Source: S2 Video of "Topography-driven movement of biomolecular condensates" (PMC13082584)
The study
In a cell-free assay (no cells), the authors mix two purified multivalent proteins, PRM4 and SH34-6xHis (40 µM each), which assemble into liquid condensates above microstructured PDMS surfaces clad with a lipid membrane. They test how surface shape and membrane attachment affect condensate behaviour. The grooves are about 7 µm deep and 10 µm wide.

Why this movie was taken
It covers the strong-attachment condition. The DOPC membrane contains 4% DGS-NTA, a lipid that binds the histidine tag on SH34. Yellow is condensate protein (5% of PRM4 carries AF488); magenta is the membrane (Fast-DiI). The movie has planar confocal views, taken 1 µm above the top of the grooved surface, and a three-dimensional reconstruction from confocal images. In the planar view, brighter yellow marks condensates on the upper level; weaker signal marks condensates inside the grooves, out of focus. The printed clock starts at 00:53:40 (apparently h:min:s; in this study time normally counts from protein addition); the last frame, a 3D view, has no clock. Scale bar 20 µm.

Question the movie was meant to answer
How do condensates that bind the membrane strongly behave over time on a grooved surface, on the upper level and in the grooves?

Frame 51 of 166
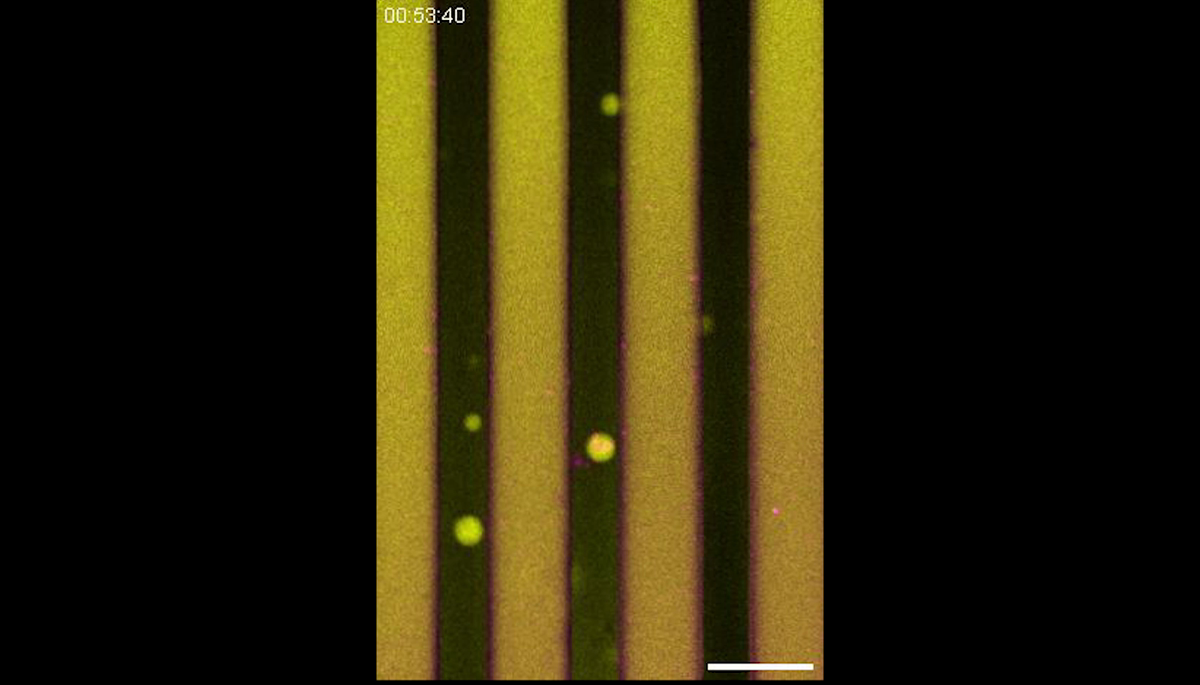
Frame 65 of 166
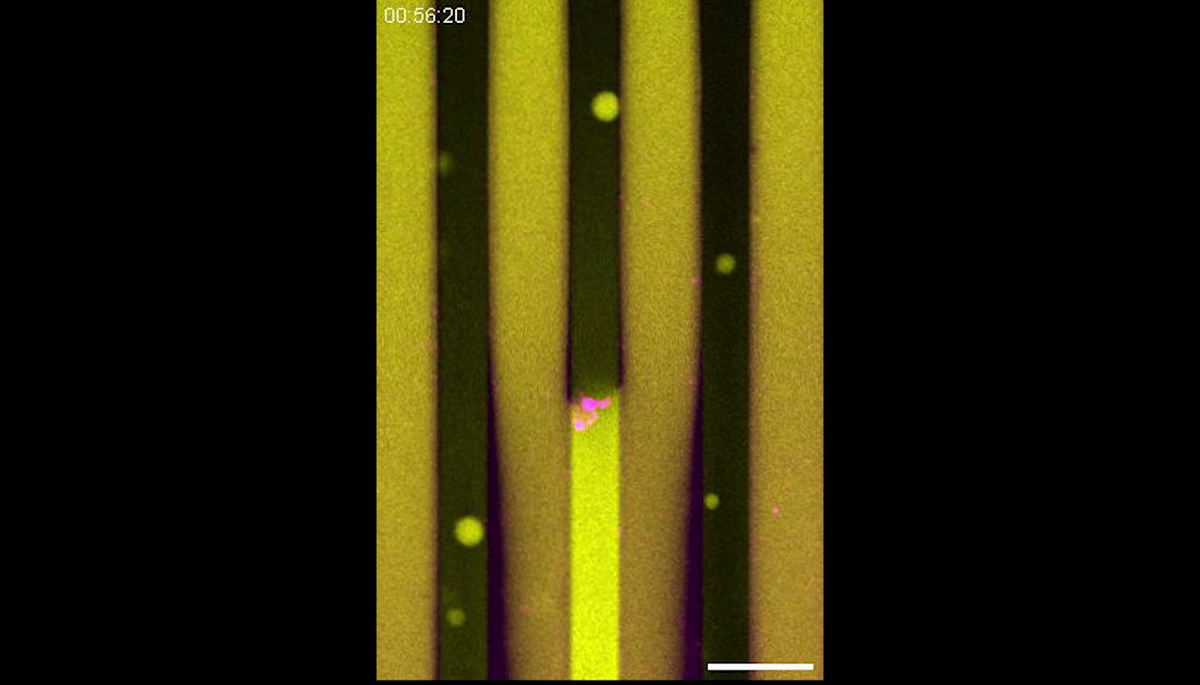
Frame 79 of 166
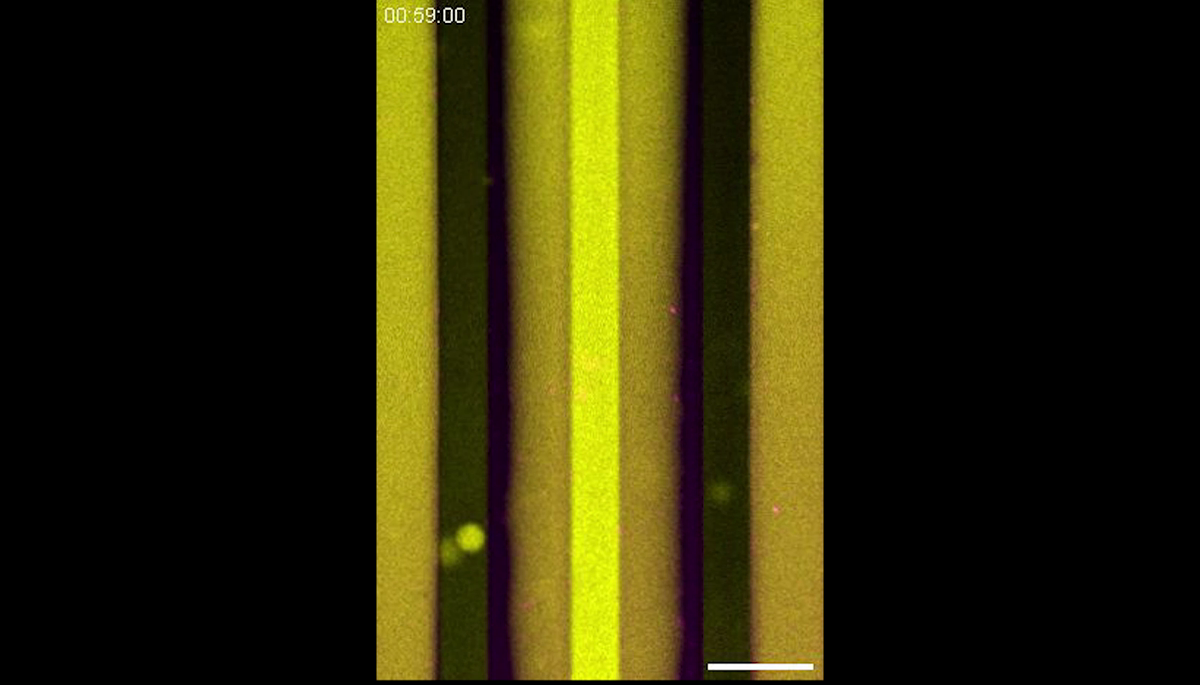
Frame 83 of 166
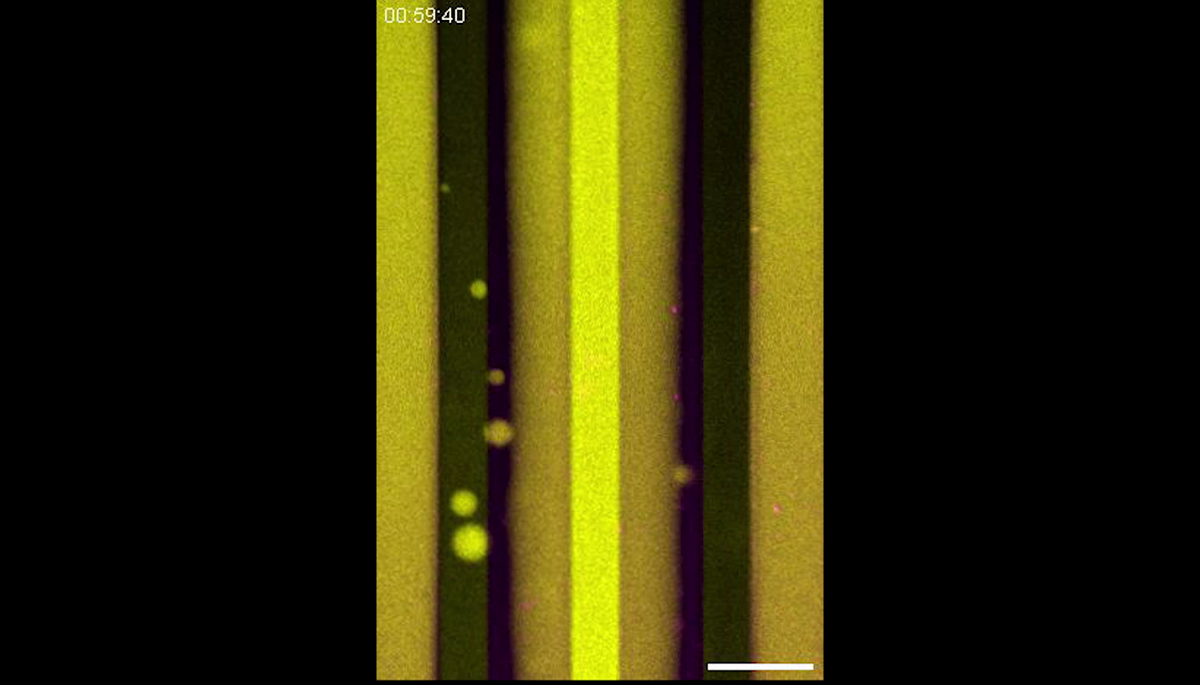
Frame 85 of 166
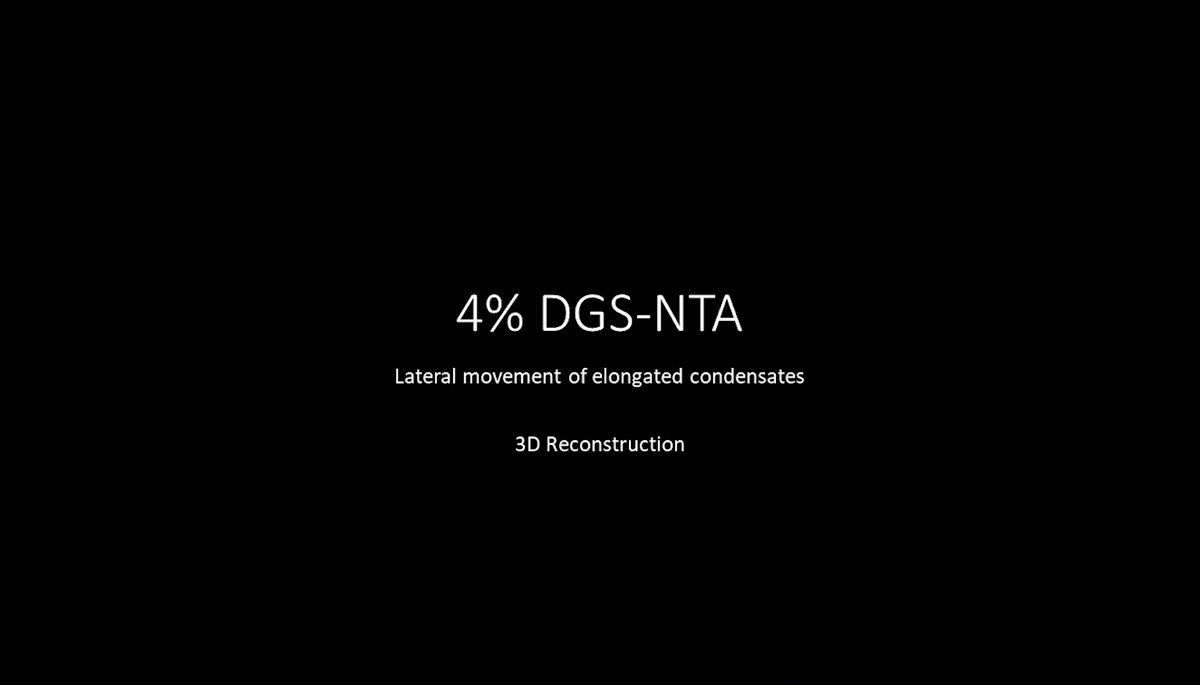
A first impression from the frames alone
Fusion travels as a steady, self-propagating wave preceded by groove swelling. Seen: the front advances about 22–28 µm per 40 s from 55:00 to 58:20 without slowing across the field. Groove signal rises tens of micrometres ahead, and the lipid clump starts moving before being reached. Established: simple two-drop coalescence or capillary filling from a fixed reservoir usually slows with distance. Inference: each joined stretch releases dome liquid that lifts the next stretch of groove surface into contact, so fuel is distributed along the path. Speed would then report the ratio of condensate surface tension to viscosity, plus groove geometry, and the topography would act as a conduit for a fusion signal.

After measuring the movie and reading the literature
Droplet fusion zips along a groove
In the one event filmed, a liquid protein strip in a groove joined the strips on both neighbouring ridges and the join ran along the groove at 0.54 to 0.70 micrometres per second without slowing overall, but the claimed swelling ahead of it cannot be told apart from small droplets landing in the groove.

What could not be tested comes first. There is one event, its origin is outside the field, and no height data are released. So the mechanism, the role of swelling and the proposed speed law are all untested.

What is seen: separate liquid protein strips filled grooves and ridges; then one groove strip joined both neighbouring ridge strips and the join ran through the field. Among ten distinct images 40 s apart, the front has six positions. Speeds were 0.54, 0.59, 0.65, 0.70 and 0.61 µm/s, much the same for brightness thresholds from 110 to 190. It therefore does not slow overall across about 125 µm, and square-root-of-time laws fit worse, but 'steady' is only approximate: it mildly accelerates, and a curve fits better than a line. Both flanking domes (2 of 2) retreat with a similar profile at four times: about 0.8 µm at the front, 4.5 µm well behind, with little scatter. The two outer domes do not retreat.

The likely reading is a capillary zipper in which each joined stretch draws on the ridge liquid beside it. That is inference, at about 70%: edge width is not volume, and a distant source would look alike.

The swelling ahead is not established. Central groove signal does rise up to 1.4-fold within 30 µm of the front. But the largest rise coincided with the loss of a droplet of about 108 µm3, and as the front then approached the signal fell. In a later interval the side grooves rose more than the centre close to the front, and side grooves without a front made jumps nearly as large. A small central excess in the remaining comparisons is close to noise. The clump's early movement, about 1 µm, follows a similar backward movement. During passage this one clump was carried about 12-15 µm forward, at about a quarter of front speed.

In S4 Fig ordinary fusion finishes in about 0.63 s, or 3.2 s with nickel. The front looks several-fold slower, so geometry or binding probably matters, though S4 used membranes without the binding lipid.

The source paper already reports fusion starting at one point and propagating like a zipper, using this event in Fig 6. What remains new is a speed series, a dome profile and one tracer, for one event. No matching measurement was found.

Decisive tests: z-stack height ahead of the front without settling droplets, a field with the origin, and speeds in the other samples.

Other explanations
1. Droplet landings cause most groove brightening ahead. For: coincidence with the 108 µm3 droplet, later fall as the front nears, equal jumps in side grooves without a front. Against: small central excess in the remaining comparisons; droplets may have floated off. About 65%.
2. The groove was filling anyway and the front only traces where the level reaches the rim. Against: no rise beyond 90 µm ahead (0.96x); the gradient along the field also appears in a side groove and is reversed in the domes, as tilt would give. A small pre-existing height gradient is not excluded. About 15%.
3. Fixed or distant reservoir below the field. Against: square-root laws fit worse. A very distant origin would look linear over this field. About 15%.
4. Drift, focus or stutter. A static speck moves 3 px or less; repeats removed. Cannot make a 125 µm front (under 2%), but jitter of up to about 7 AU, the one-frame rise in the left groove at frame 76, does weaken the groove-signal claim.

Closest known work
Nearest: PMC13082584 (source, opened): the same event and its propagation. Left as new: a speed series, the dome-retreat profile and forward transport of one clump, for one event. Next: PMC11036382 (opened, passages): same lab and assay; condensates stretch and fuse along grooves, capillary forces direct fusion; no groove-to-ridge front in the passages read. PMC10439220 (opened, passages): droplets on oil-impregnated textures attract and merge with capillary drainage; related physics, no travelling front. PMC13308056 (opened, passages): capillary bundling of microtubules by condensates; no fusion front in passages returned. PMC11324514 (abstract only): ZO-1 layer elongating round the apical interface. PMC10673007 (abstract only): power laws for bridge growth in coalescing drops. Steady 'zipping' wetting fronts on textured surfaces are recalled from memory and were not retrieved: a lead, not a test.

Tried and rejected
First groove window lay on a dome, so a check profiles were discarded and redone. Glare from groove walls as cause of brightening: rejected, the rise fills the lumen. Dome brightening ahead as swelling: rejected, outer domes brighten equally. Groove height from the 3D frames: rejected, a droplet sits at the cut face and the rendering saturates. Liquid volume balance: not attempted as proof, because one focal plane cannot give volume. Droplet accounting is suggestive only, since droplets may float off.

